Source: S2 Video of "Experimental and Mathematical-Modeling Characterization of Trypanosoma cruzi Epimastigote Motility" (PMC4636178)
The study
The authors film epimastigotes, a flagellated form of the parasite T. cruzi, extract their trajectories by image analysis, measure step speed, direction changes and displacement, and build a mathematical model of the movement. They compare wild-type CL-Brener with a transgenic strain carrying an extra copy of the LYT1 gene and overexpressing both LYT1 isoforms.

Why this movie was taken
It is the typical example recording of the transgenic strain; a companion movie shows the wild type. Live parasites in culture medium lie between a PVP-treated slide and coverslip held 10 µm apart by latex beads, so that they move almost in two dimensions. Single-panel phase contrast, 40X objective, 25 °C; no fluorescent marker. Recording was at 30 frames per second; the playback rate is not stated, and no clock or scale bar is visible. Small red marks are drawn on parasites; the paper does not explain them, but they are probably the centroid positions found by the tracking software.

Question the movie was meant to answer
How do individual epimastigotes of this strain move over time, in path, speed and direction?

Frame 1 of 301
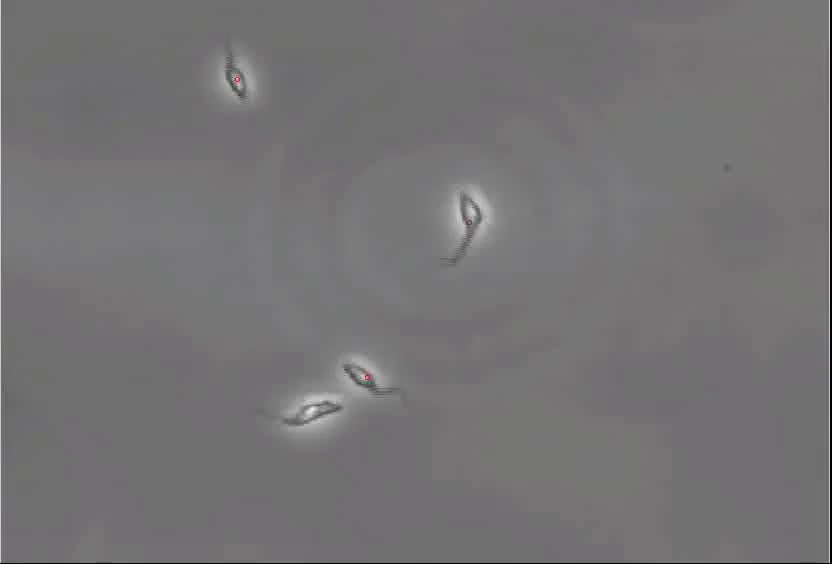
Four *T. cruzi* epimastigotes, the form that multiplies in the insect gut and in culture, lie in a film of medium thin enough to keep their swimming nearly flat. Each cell has a spindle-shaped body, stiffened by microtubules under its membrane, and a single flagellum that emerges near the anterior end. In *T. cruzi*, dynein-driven waves normally run from flagellar tip to base (PMC8777028); in the related *Leishmania* such waves pull the cell along flagellum first, while asymmetric base-to-tip beating rotates it (PMC7595685). A path therefore probably reflects how the cell switches between beating modes. This strain overexpresses LYT1, a protein that lyses membranes in acid and acts in infection and stage development, with one isoform found in the kinetoflagellar region (PMC3613072); the experiment asks how such cells move.

The cells appear intact and are probably beating: the flagella of the three marked cells have comb-like edges, as expected if they moved while the image was being captured, and the central cell's flagellum is bent near its tip. The four flagella point in different directions, so the cells share no heading. The two neighbours lie close, but their flagella extend away from each other, with no clear sign of attachment. A single frame cannot show speed or direction of travel.

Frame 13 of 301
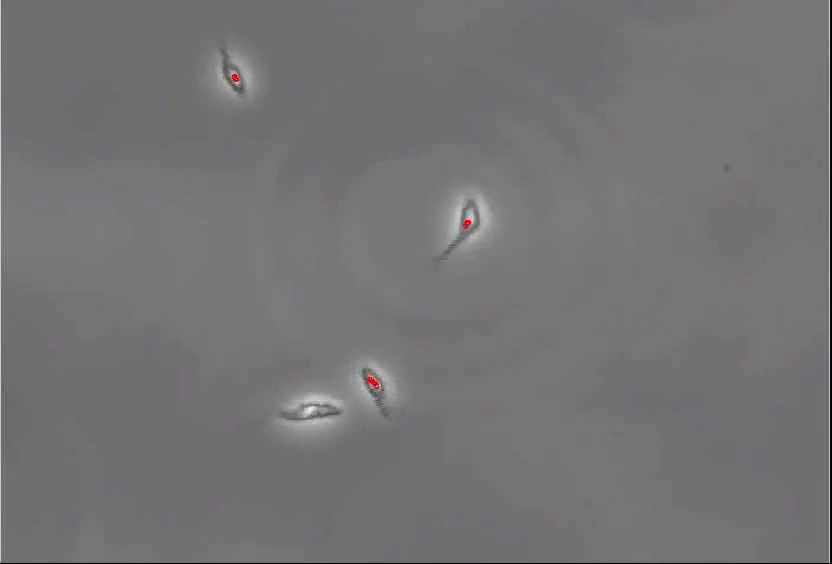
The central cell is already turning as it beats, while the marked neighbour makes the most ground, over about 0.4 s if every recorded frame was kept. The central cell's body swings 20–25° toward the side on which its flagellum is bent, and it edges forward by about 0.15 of a body length. Its flagellum changes between more and less bent in almost every successive frame, which fits about 14–15 beats per second unless the true beat outruns the camera. At this scale viscosity stops any coasting, so each sideways stroke is balanced by a counter-turn of the body; uneven strokes leave a net turn.

The marked neighbour creeps flagellum-first by about 0.3 of a body length while its flagellum swings from side to side and its body rocks, ending at a steeper angle; its tracking marks form a short streak along this advance. The upper cell rocks by nearly 20° and shifts about a tenth of a body length, also flagellum-first. This direction fits tip-to-base waves, though the waves themselves cannot be followed here. The unmarked cell mostly stays in place, but it pivots late and its flagellum becomes hard to see, probably because it bent out of focus.

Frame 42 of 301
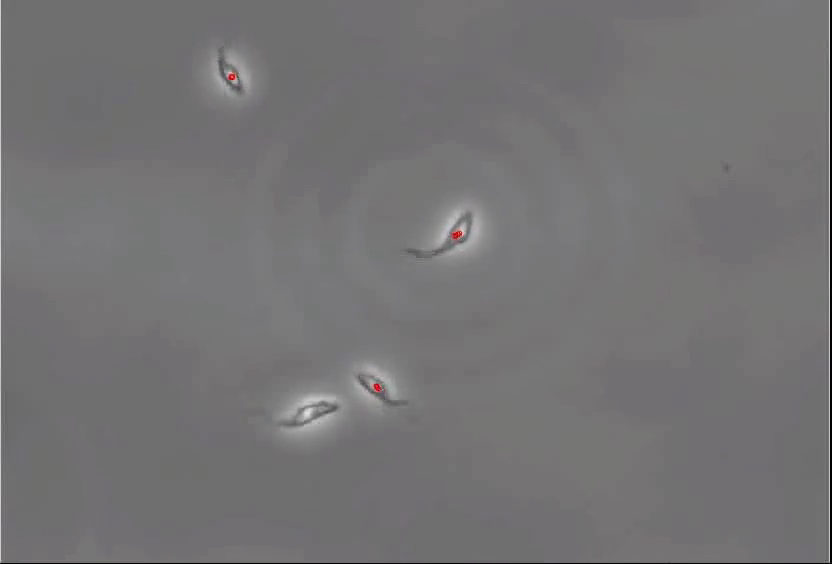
The central cell keeps steering as it advances, while the other three mostly rock in place, over roughly a second if every frame was kept. Its flagellum stays bent toward the same side as at the start: the bend deepens and eases in nearly every successive frame but does not cross to the other side. The body swings round toward that side by about 25° and creeps flagellum-first by about a third of a body length. A bend bias held through many beats would steer the cell gradually, probably through uneven dynein activity around the axoneme, which cannot be seen here.

The marked neighbour alternates between steep and shallow angles about five times a second as its flagellum flexes, yet hardly advances, so most of its strokes cancel. From about frame 23 the upper cell swings by some 30° between upright and tilted, roughly four times a second, and gains almost nothing. The unmarked cell tilts back, and a faint flagellum reappears beyond its anterior end, supporting the idea that it had left focus.

The neighbour's tracking streak has shortened, so the marks probably show only recent positions, not the whole path.

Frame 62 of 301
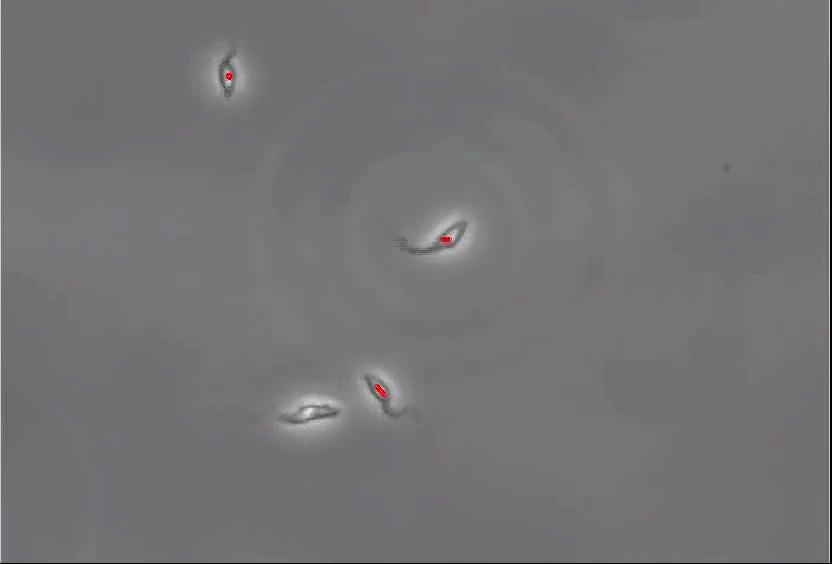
The central cell keeps turning toward the side its flagellum favours, at an unhurried, unchanged pace, over about 0.7 s if every frame was kept. Its flagellum becomes straighter and more curved many times, in close to every successive frame, yet it always curves to the same side. The body follows, swinging 15–20° to a shallower angle and creeping flagellum-first by about a quarter of a body length. Its short streak of recent positions has rotated too, so the path is curving as well as the body. This supports a bend bias that survives individual strokes.

The marked neighbour rocks with little gain until about frame 55, then advances along its body axis. Its lengthening streak suggests larger steps, while its flagellum bends into a hook and its body steepens. Probably a few strokes became more effective, since nothing can be stored as momentum.

The upper cell still swings by about 30°, four times a second or so, with almost no net travel. The unmarked cell levels slightly late on, as its faint flagellum fades again, probably by leaving focus.

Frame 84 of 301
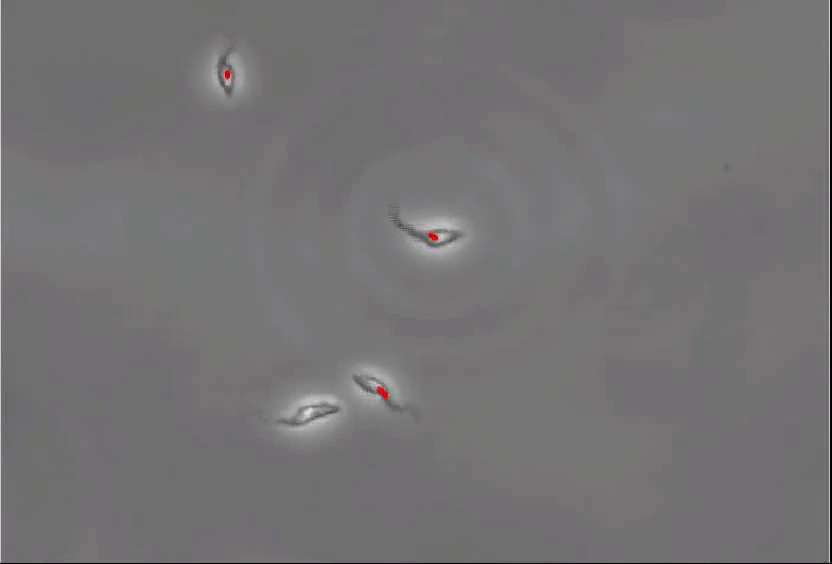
The central cell is still being steered by a bend bias, and its heading has now swung well round, by some 35–40° over about 0.7 s if every frame was kept, faster than just before. Its flagellum deepens and eases its bend from frame to frame, but always curves toward the same side. The body levels out behind it and moves flagellum-first by a little over a quarter of a body length, so its path curves more tightly.

The marked neighbour's run does not last. It edges forward until about frame 73, stalls, then by frame 84 swings shallower as its flagellar hook opens out and its posterior end shifts backward. Without inertia, straightening the hook could itself push the body back; a brief base-to-tip wave is another possibility, but no wave is resolved.

The upper cell flips repeatedly between upright and tilted with no net travel, so its strokes largely cancel. Each flip takes it through about 30° and one round takes about a quarter of a second, too slow to be the beat of the central cell's flagellum. The unmarked cell tilts slightly and its faint flagellum returns, but it stays in place.

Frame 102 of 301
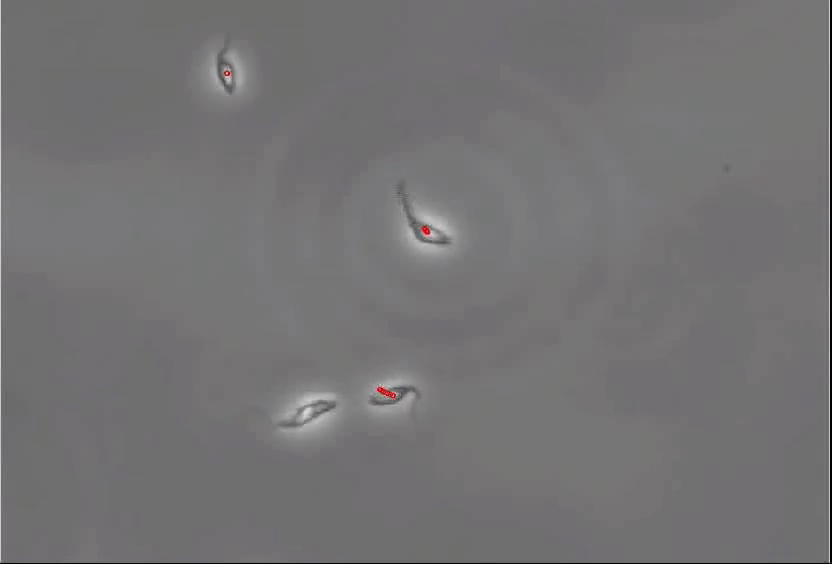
The marked neighbour makes an abrupt turn, probably driven by a single large flagellar bend rather than by the sustained bias that steers the central cell. Over about 0.6 s, if every frame was kept, its body first flattens; by frame 93 its flagellum folds sharply to one side near the base. Between frames 96 and 102 the body swings a further 30° the opposite way, ending about 50° from its starting angle with the flagellum hooked back over its anterior end. This is the counter-turn expected when no net torque acts on a swimmer, although some roll of the body could contribute. In the same 0.2 s the cell jumps forward by about a third of a body length, so this bend propels as well as turns, and its streak lengthens. The widening gap from the unmarked cell argues against attachment between them.

The central cell keeps curving as before, its heading now past level, and gains roughly a quarter of a body length. The upper cell's regular rocking stops: from about frame 90 it holds nearly one angle, and its marks collapse nearly to a point. The unmarked cell levels briefly, then steepens without travelling.

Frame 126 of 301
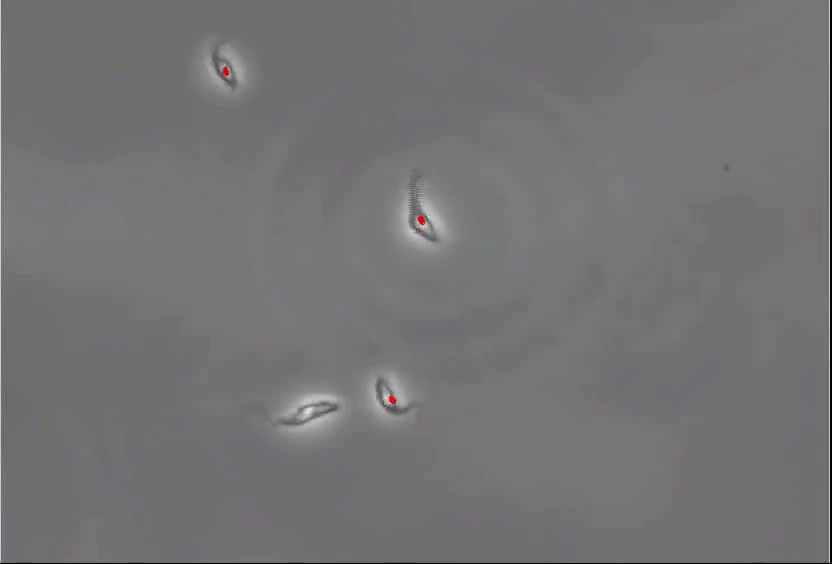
The marked neighbour undoes its abrupt turn by throwing its flagellum to the other side, so that turn was a large swing, not a lasting change of heading. Over about 0.8 s, if every frame was kept, the flagellar hook opens by frame 110, and by frame 114 the flagellum curves to the opposite side. The body counter-rotates by roughly 80°, mostly between frames 106 and 118, then stays steep. Bending probably passed to the opposite side of the axoneme, although body roll could exaggerate the apparent switch. Its streak of recent positions shrinks to a cluster: most of this activity reorients the cell without carrying it anywhere.

The central cell keeps its one-sided curve, turning another 25–30° and advancing flagellum-first by about a quarter of a body length. The upper cell resumes rocking, but in slower, less regular swings of about 20°, with little travel. The unmarked cell levels slightly without travelling, while its faint flagellum is visible again from frame 106 on.

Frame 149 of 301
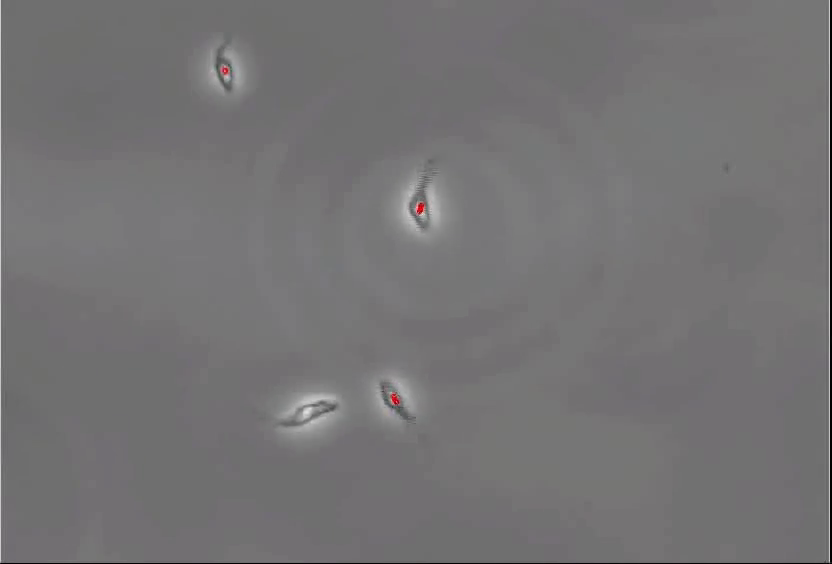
The central cell is turning as a unit: body and flagellum rotate together while the angle between them stays roughly the same. Over about 0.8 s, if every frame was kept, the body swings some 25–30° toward the side its flagellum favours and advances flagellum-first by about a third of a body length, with its streak of recent positions lengthening along the new heading. The kink keeps its sense through the beating, which suggests a standing bend with propulsive waves superimposed. Uneven dynein activity could hold it, but so could a built-in asymmetry where the flagellum joins the body; the movie cannot separate them.

The marked neighbour first stands nearly upright with its flagellum thrown sideways, then from about frame 141 the flagellum straightens and the body tilts back some 30° into line with it. Its centroid barely moves, so this is another largely cancelling bend and counter-turn.

The upper cell becomes more upright without travelling. The unmarked cell levels briefly, then tilts back in place.

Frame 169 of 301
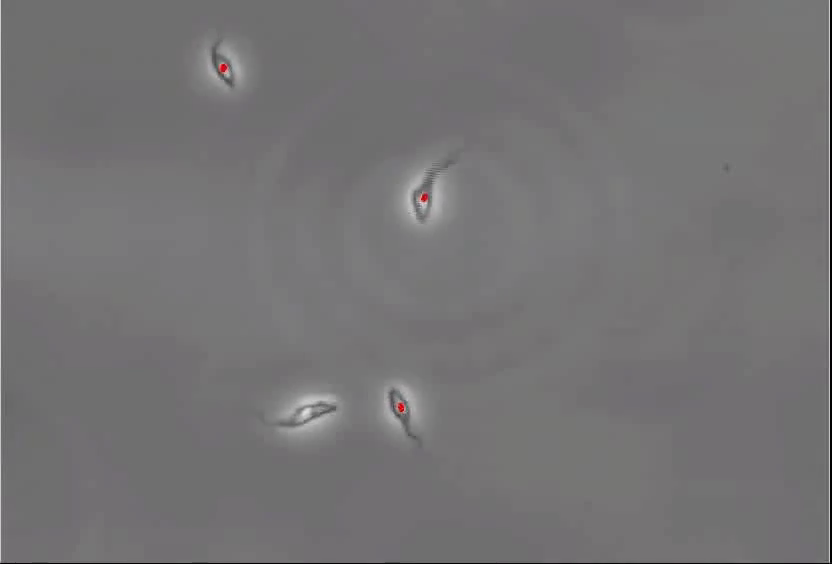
The central cell still steers toward the same side, and its one-sided bend carries a fast beat. Over about 0.7 s, if every frame was kept, the flagellum is hooked in one frame and more open in the next, through most of the run from frame 155 to 163, and it never crosses to the other side. The body rocks by a few degrees at the same rapid rhythm, yet ends roughly 20° further round and about a quarter of a body length ahead, flagellum-first. This fits a lasting average bend with a beat of about 14–15 per second superimposed. In other flagella, such a static curvature added to a travelling wave is one known way to make a beat asymmetric (PMC7595685); a camera this slow could still disguise a faster rhythm.

The marked neighbour now beats rapidly with its flagellum almost in line: its body shakes by 10–20° between successive frames until about frame 165, then settles at a steep angle. It gains about a quarter of a body length flagellum-first, and it finishes with the flagellum extended ahead nearly in line.

The upper cell tilts with minimal travel. The unmarked cell stays put, its faint flagellum coming and going.

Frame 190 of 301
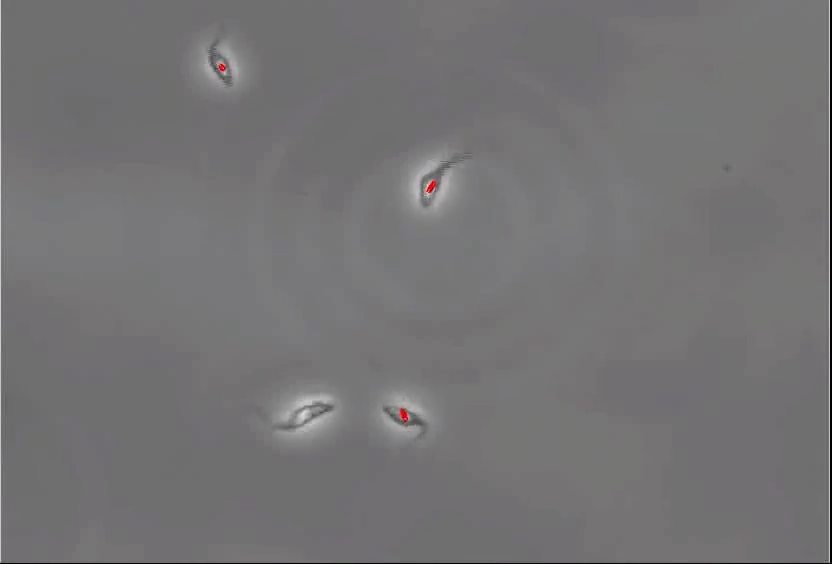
The marked neighbour turns again by throwing one large flagellar bend, the same kind of counter-turn it made earlier. Over about 0.7 s, if every frame was kept, its flagellum goes from nearly in line to hooked sideways. Its body swings the opposite way by roughly 40–45°, in two steps: around frames 179–181 and again, fastest, between frames 185 and 187. The centroid shifts about a quarter of a body length, mostly with the last step, so the bend moves the cell forward a little as well as reorienting it. Whether this heading persists depends on the next strokes, since its earlier swing was undone.

The central cell still steers toward its favoured side. Its flagellum is hooked and then more open in alternate frames, as around frames 182–187, while the body turns about 15–20° and advances flagellum-first by about a third of a body length. Because bending and easing follow each other within a fifteenth of a second or so, the movie cannot show which phase of the beat pulls the cell forward.

The upper cell rocks upright and back without travelling. The unmarked cell levels slightly, then steepens in place.

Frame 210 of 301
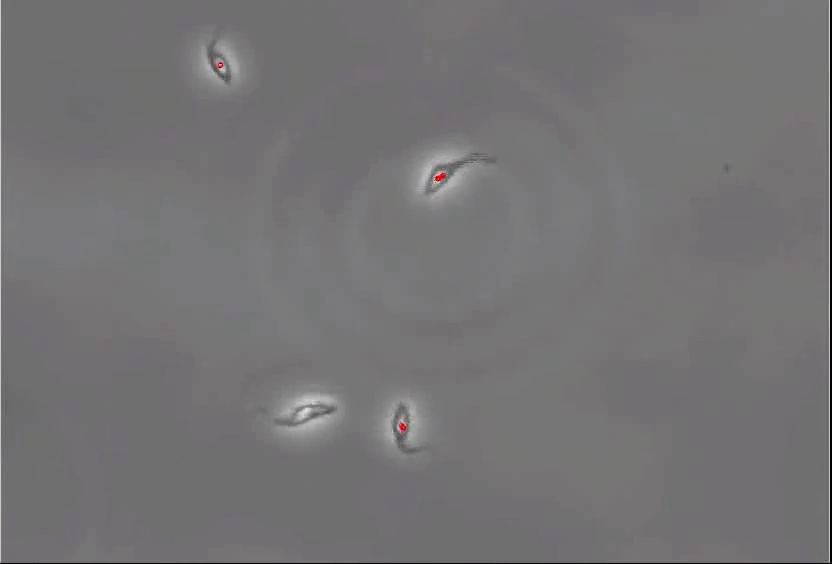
The marked neighbour reverses its turn by throwing its flagellum to the opposite side, repeating the paired swings seen earlier. Over about 0.7 s, if every frame was kept, the flagellum is still hooked one way at frame 196, but by 197 it projects to the other side. The body counter-rotates about 75°, fastest between frames 196 and 200, and ends nearly upright. This more than cancels the previous swing, while the centroid gains only about a fifth of a body length, nearly all of it before the flagellum switches sides. Alternating large bends swing this cell's body far to each side of its course, although body roll could contribute.

The central cell turns about 25° toward its favoured side, most of it by frame 200, and advances flagellum-first by about 0.3 of a body length. Its average bend then becomes shallower and its turning slows with it, which fits the bend as the cause of the turning; its forward progress does not fall.

The upper cell stays in place, its marks collapsing toward a point; the unmarked cell levels slightly without travelling.

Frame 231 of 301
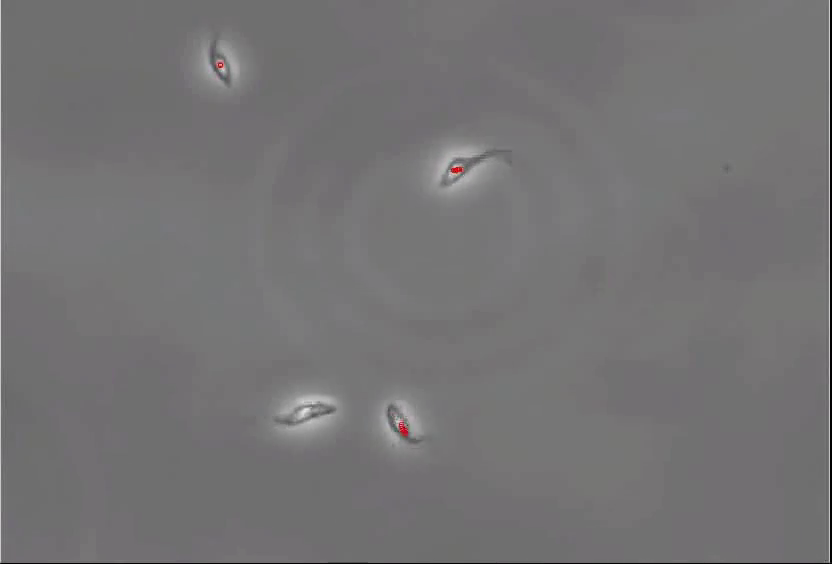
The central cell is now travelling more than turning. Over about 0.7 s, if every frame was kept, it advances flagellum-first by roughly 0.4 of a body length while its body swings only some 5–10° further toward the favoured side. Its flagellum alternates between straighter and more curved without a deep hook. Its streak of recent positions has rotated nearer to the flagellum's line than to the body's, so the flagellum probably sets the course and pulls the body along obliquely, with turning reduced as the bend bias weakens.

The marked neighbour holds nearly upright until frame 227 with its flagellum thrown sideways, then tilts some 25–30° by frame 231 as flagellum and body come closer into line. Comb-like body edges confirm fast motion, yet the centroid barely moves. Here relaxing a bend seems enough to reorient the cell; as around frame 141, no opposite throw is seen.

The upper cell stays in place. The unmarked cell steepens briefly, then levels without travelling.

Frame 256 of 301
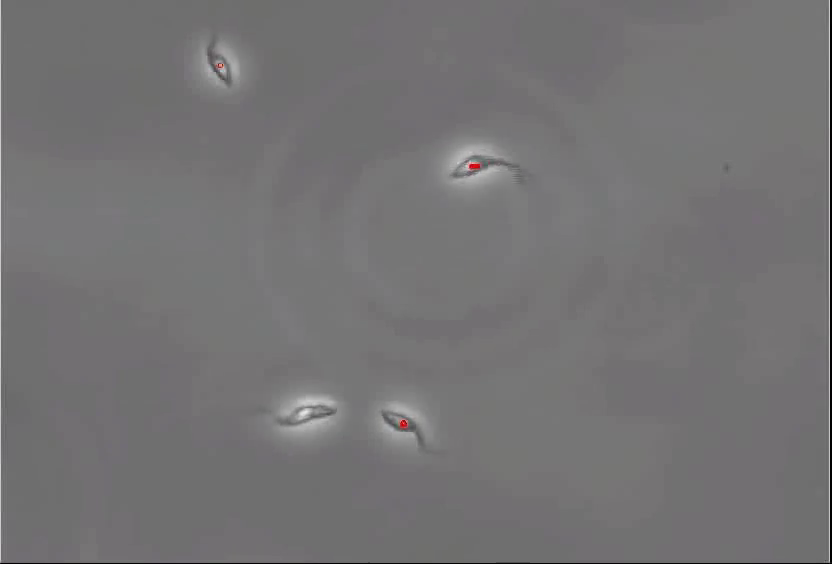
The marked neighbour carries its flagellum through the straight position and on to the opposite side, so the relaxation I described by frame 231 was the start of another full swing. Over about 0.8 s, if every frame was kept, the flagellum comes into line with the body by frame 235, stays nearly straight to 248, then curves to the other side by 252. The body counter-rotates by roughly 30°, with its last clear step as the new bend forms. Its recent positions collapse into a small cluster, so the swing mainly changes heading.

The central cell resumes steering: its flagellum is fairly straight until frame 239, then curves toward its favoured side from 243 onward. The body turns about 15° and advances flagellum-first by roughly 0.4 of a body length, so the weaker turning noted before was temporary and forward progress did not suffer as the curve returned.

The upper cell stays in place. The unmarked cell steepens and levels again, its faint flagellum returning.

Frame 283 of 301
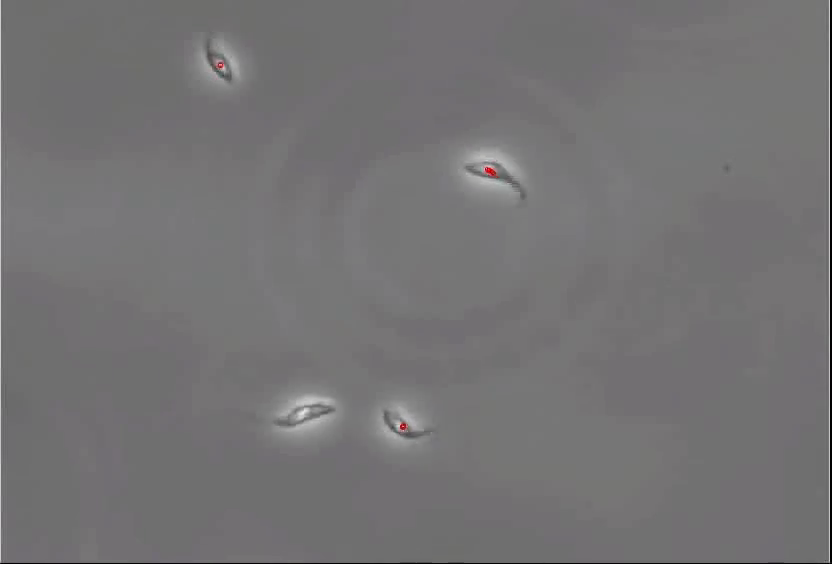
The marked neighbour makes another paired swing, with the second half far faster than the first. Over about 0.9 s, if every frame was kept, its flagellum stays bent to one side and draws into a tight hook by frames 269–274, while the body counter-turns some 20° to nearly level. The flagellum then comes into line by frame 279 and curves to the opposite side by 283, and the body snaps back roughly 40°. Its centroid scarcely moves, so the bends trade rotation between flagellum and body without propelling the cell. Bending probably shifted quickly across the axoneme, though body roll could add to the apparent speed.

The central cell turns about 30–35° toward its favoured side, its strongest recent turning, yet still advances flagellum-first by a little over a third of a body length. Its flagellum is more hooked and less hooked in alternate frames, as around frames 267–270, without reversing sides, and its average bend is deeper than during the straighter stretch. Its recent positions rotate with it: the same bias keeps curving the path.

The upper cell, almost still for about two seconds, tilts once by some 15° near frame 278, while the unmarked cell rocks by 15–20°; neither travels.

